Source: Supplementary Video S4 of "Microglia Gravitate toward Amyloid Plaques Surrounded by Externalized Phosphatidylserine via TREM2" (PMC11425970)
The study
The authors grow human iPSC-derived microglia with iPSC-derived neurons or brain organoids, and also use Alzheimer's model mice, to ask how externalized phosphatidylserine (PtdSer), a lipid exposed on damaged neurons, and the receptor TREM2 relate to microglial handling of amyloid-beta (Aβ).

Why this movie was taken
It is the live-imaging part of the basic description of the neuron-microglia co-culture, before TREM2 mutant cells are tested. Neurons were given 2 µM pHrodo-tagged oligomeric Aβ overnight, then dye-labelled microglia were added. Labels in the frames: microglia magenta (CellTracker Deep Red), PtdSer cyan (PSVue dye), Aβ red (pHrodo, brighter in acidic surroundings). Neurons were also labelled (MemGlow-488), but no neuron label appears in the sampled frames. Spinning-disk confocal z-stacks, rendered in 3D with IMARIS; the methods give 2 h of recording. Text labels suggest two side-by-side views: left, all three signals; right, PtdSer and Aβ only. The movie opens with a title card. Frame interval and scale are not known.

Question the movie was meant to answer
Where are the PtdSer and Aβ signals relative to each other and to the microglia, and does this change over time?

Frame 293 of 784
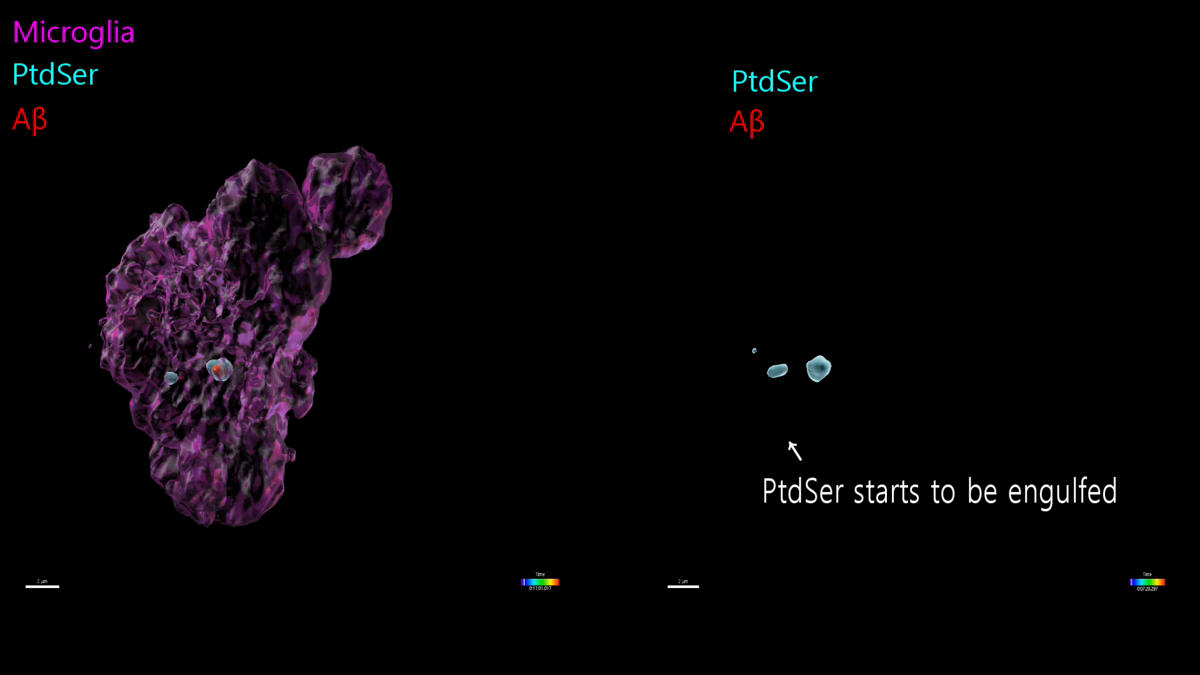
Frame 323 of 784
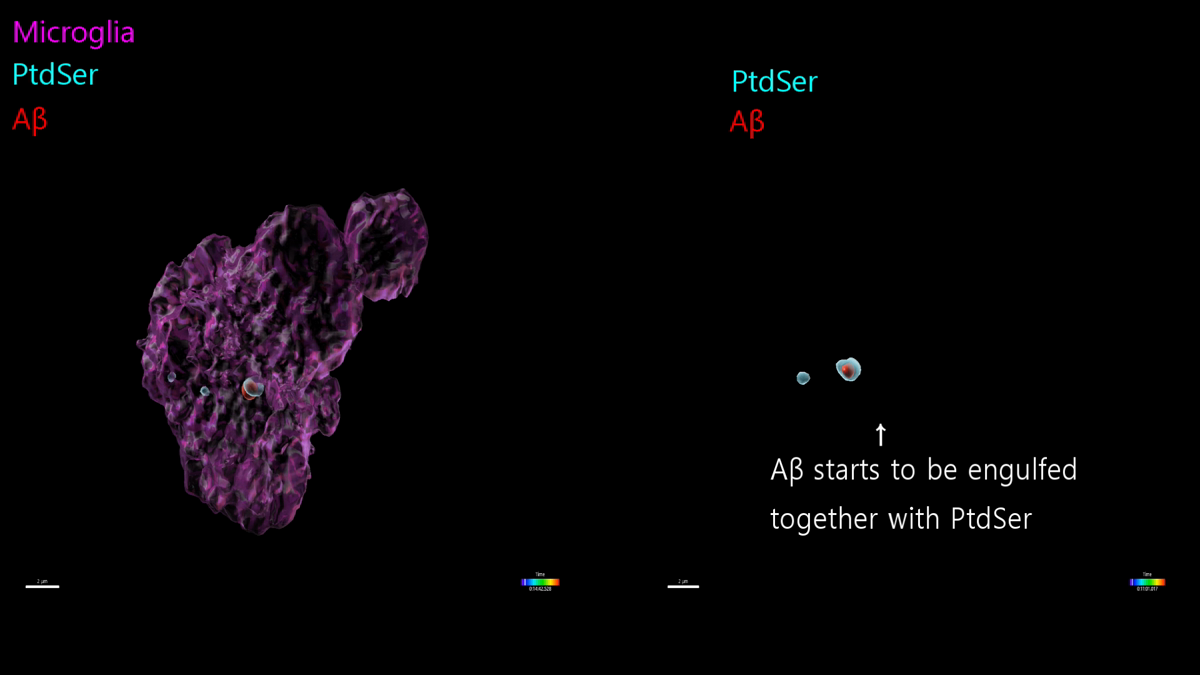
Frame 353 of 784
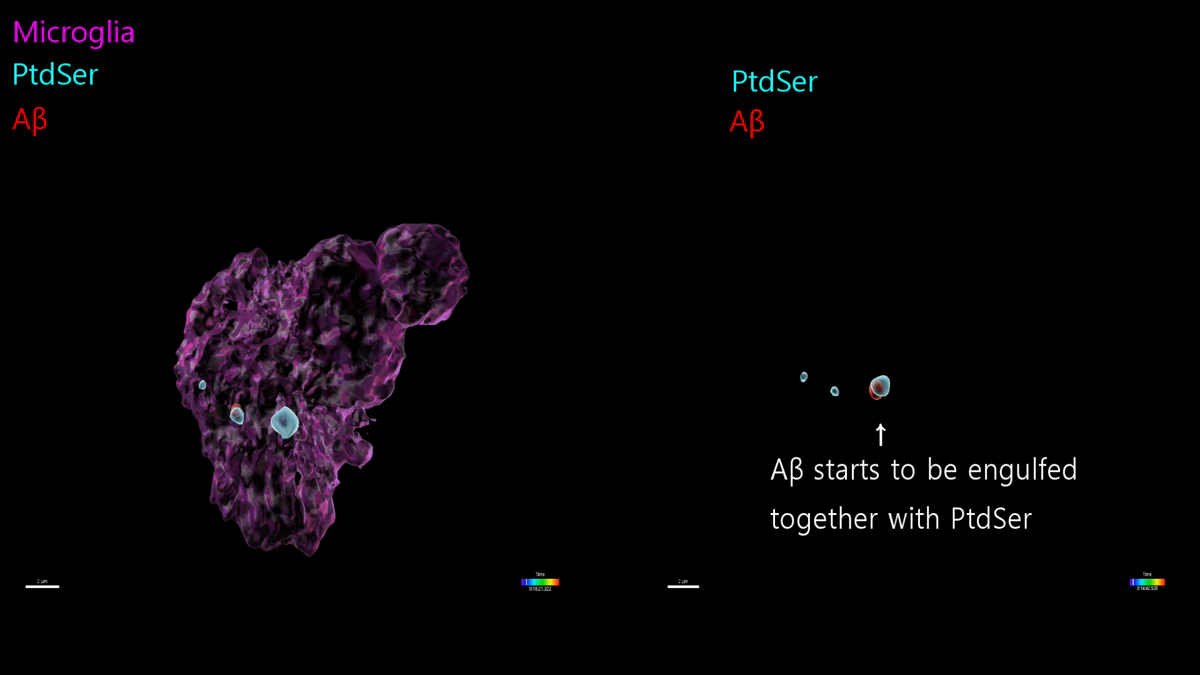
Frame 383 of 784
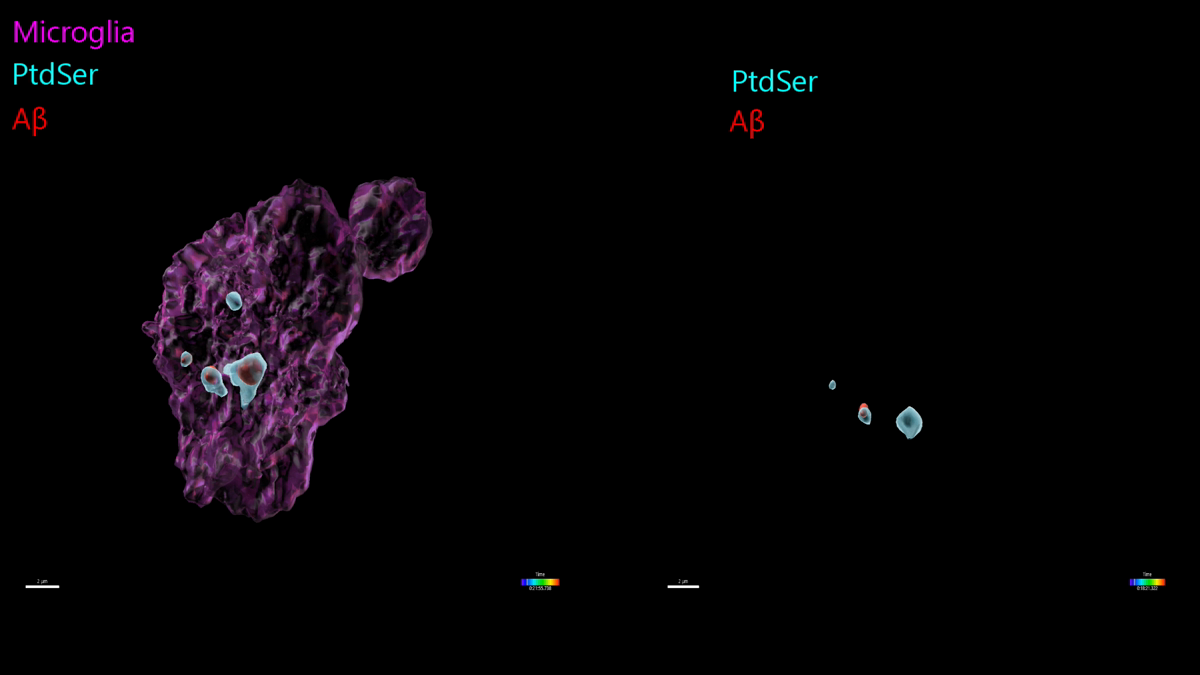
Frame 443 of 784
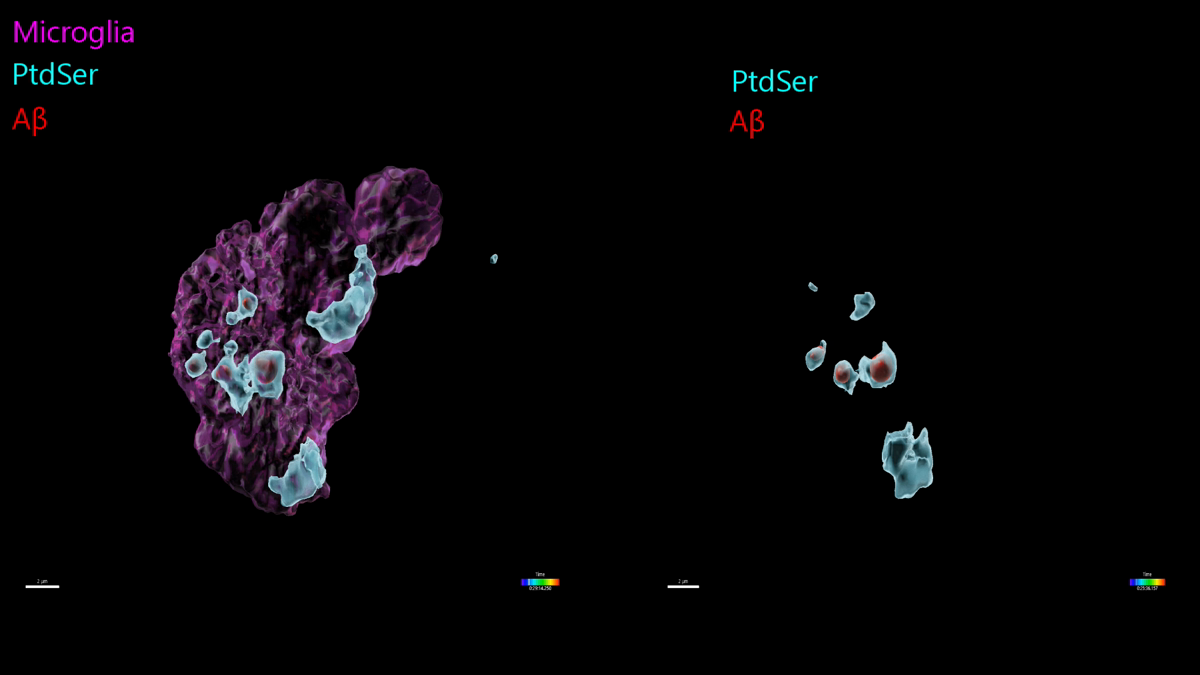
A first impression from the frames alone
PtdSer becomes visible before Aβ in all four bodies, with different delays. Seen: each body shows PtdSer before any visible pHrodo-Aβ. The larger body becomes Aβ-positive at about 11 min, the smaller by about 18 min, the third by about 22 min and the shoulder body by about 29 min. Known: phagosomes acidify over minutes to tens of minutes, and pHrodo is dim at neutral pH. Inference: each compartment acidified on its own schedule, or PtdSer-bearing membrane entered first and Aβ arrived later by fusion with loaded endosomes. Only the second would challenge simultaneous uptake. Displayed PtdSer also rose strongly over this period, so thresholds or dye loading could contribute to the order.

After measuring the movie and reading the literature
Lipid drawn before amyloid in one cell
In a 3D rendering of one human microglial cell, 4 of 4 bodies that end up holding both signals show the "eat-me" lipid 7 to 22 minutes before amyloid, an order the authors already caption, but the rendering omits amyloid visible in their unrendered images, so what causes the delays cannot be told.

The deciding tests cannot be run: the movie has no raw intensities, surface thresholds cannot be varied, and there is no pH-insensitive Abeta tag, acidification block or proof of enclosure. What follows is about one cell.

Does a microglial cell take in the eat-me lipid phosphatidylserine (PtdSer) before amyloid-beta? In this rendering 4 of 4 bodies that end up with both signals show PtdSer first. The movie is 19 time points about 3.7 minutes apart. Lags are at least 11 minutes for the larger body, about 11 for the smaller, at least 22 for the third and about 7 for the shoulder body. The switch-on survives a change of pixel cut-off and both views agree. Red is then kept at nearly all later time points. These results favour a real order.

Others do not. Two of the four carry PtdSer at time zero, so entry is unseen. The larger body loses visible red at 18:21 and the third loses its PtdSer at 11:01. A large PtdSer sheet never shows red, so the four were picked because they turned red. Displayed PtdSer grew about tenfold between 18 and 29 minutes.

Figure 2f shows what the movie leaves out. Two of its four unrendered panels contain red that is not rendered: faint spots at 0', one about 2 um from the arrowed PtdSer spot, and a bright mass at 22'. I infer that Abeta surfaces were selected, though a clipped volume is possible. Neurons had been given Abeta overnight, while PSVue was in the medium during recording. Against this, the PtdSer spot arrowed at 0' shows no red, but nor does the brightest spot at 62', which is rendered with red.

The order is not a rule elsewhere: 1 of 3 cells in Video S5 is PtdSer-first, and in Video S8 the Abeta body comes first.

Staggered acidification is plausible, since phagosomes commonly begin fusing with late endosomes 10-30 minutes after forming (PMC2699028). Later delivery of Abeta is not excluded: red lies partly outside PtdSer early in 2 of 4 bodies, but none shows it arriving. Cause and mechanism are untested.

The order is not new: the authors caption it, propose PtdSer as a trigger and picture the shoulder body PtdSer-only at 22' and red by 47'. Only the per-body delays are unstated.

Verdict: order confirmed as drawn in 4 of 4 selected bodies of one cell; delays not safe to read as biology; interest low.

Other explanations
A. Staggered acidification of cargo that entered together (about 30%, untested). FOR: pHrodo brightens in acid (established); phagosomes typically begin fusing with late endosomes 10-30 min after forming (PMC2699028), in the range of the lags; red mostly persists. AGAINST: entry and enclosure are not shown; 2 of 4 bodies carry PtdSer at time zero; pHrodo-Abeta is visible outside cells in S5, S6 and S8, so it is not only an acid-compartment signal; red is lost from the larger body for one time point; no pH-insensitive tag.
B. PtdSer membrane first, Abeta later by fusion or fresh capture (about 7%, untested). FOR: red is partly outside the PtdSer shell early in 2 of 4 bodies; a separate red spot lies near PtdSer at 0'. AGAINST: 0 of 4 bodies shows a rendered red object approaching; partial PSVue staining or channel offset would look the same.
C. Occlusion by an opaque PtdSer shell (about 5% as main cause of the onsets, but a likely cause of the 18:21 loss). FOR: red goes and returns in one body. AGAINST: red shows through at most other time points.
Remainder (about 3%): other causes.

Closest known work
Nearest: PMC11425970 (source, opened): the same cell and the same order, captioned and pictured. Left as new: only the numerical delay of each of 4 bodies, in one cell, which cannot be trusted as biology.
PMC10548173 (EMBO J 2023; passages opened): PSVue rises on spines over 45 min after Abeta oligomers; pHrodo-synaptosome engulfment. Same dyes and PtdSer-TREM2 idea; no per-compartment PSVue-to-pHrodo lag in the passages read.
PMC2699028 (2009; passages opened): times internalization, acidification and endosome/lysosome fusion separately with beads. Has the separate readouts missing here; epithelial cells.
PMC9538179 (passages opened): pHrodo-tagged fungi in macrophages, imaged every 3 min; different cargo.
PMC11024195 (abstract only): ordinary dyes do not sufficiently separate engulfment from acidification.
PMC11710528 (abstract only): separates surface-bound from lysosomal Abeta.
PMC9674339 (opened by keyword, no matching passage).

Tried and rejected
- Mis-synchronised views: left and right step at different video frames; paired by clock time they show the same objects, so the order stands. This went against an artefact reading.
- Red-detection cut-off: 8 to 40 grey levels does not change when red first appears in the view. This also went against an artefact reading, but it varies pixel colour, not the IMARIS surface threshold, which could not be tested. Per-body onset was measured at one cut-off.
- Rendered red area as pHrodo brightness: rejected; surfaces are lit objects.
- Raw 0' red spot as proof that Abeta was already in a PtdSer body: rejected; about 2 um away, in a small printed panel.
- Identity swap of third and smaller bodies: offset from the larger body (about -57 to -77 px for the third, -31 to -46 px for the smaller) supports the assignment, though the third is missing at 11:01.

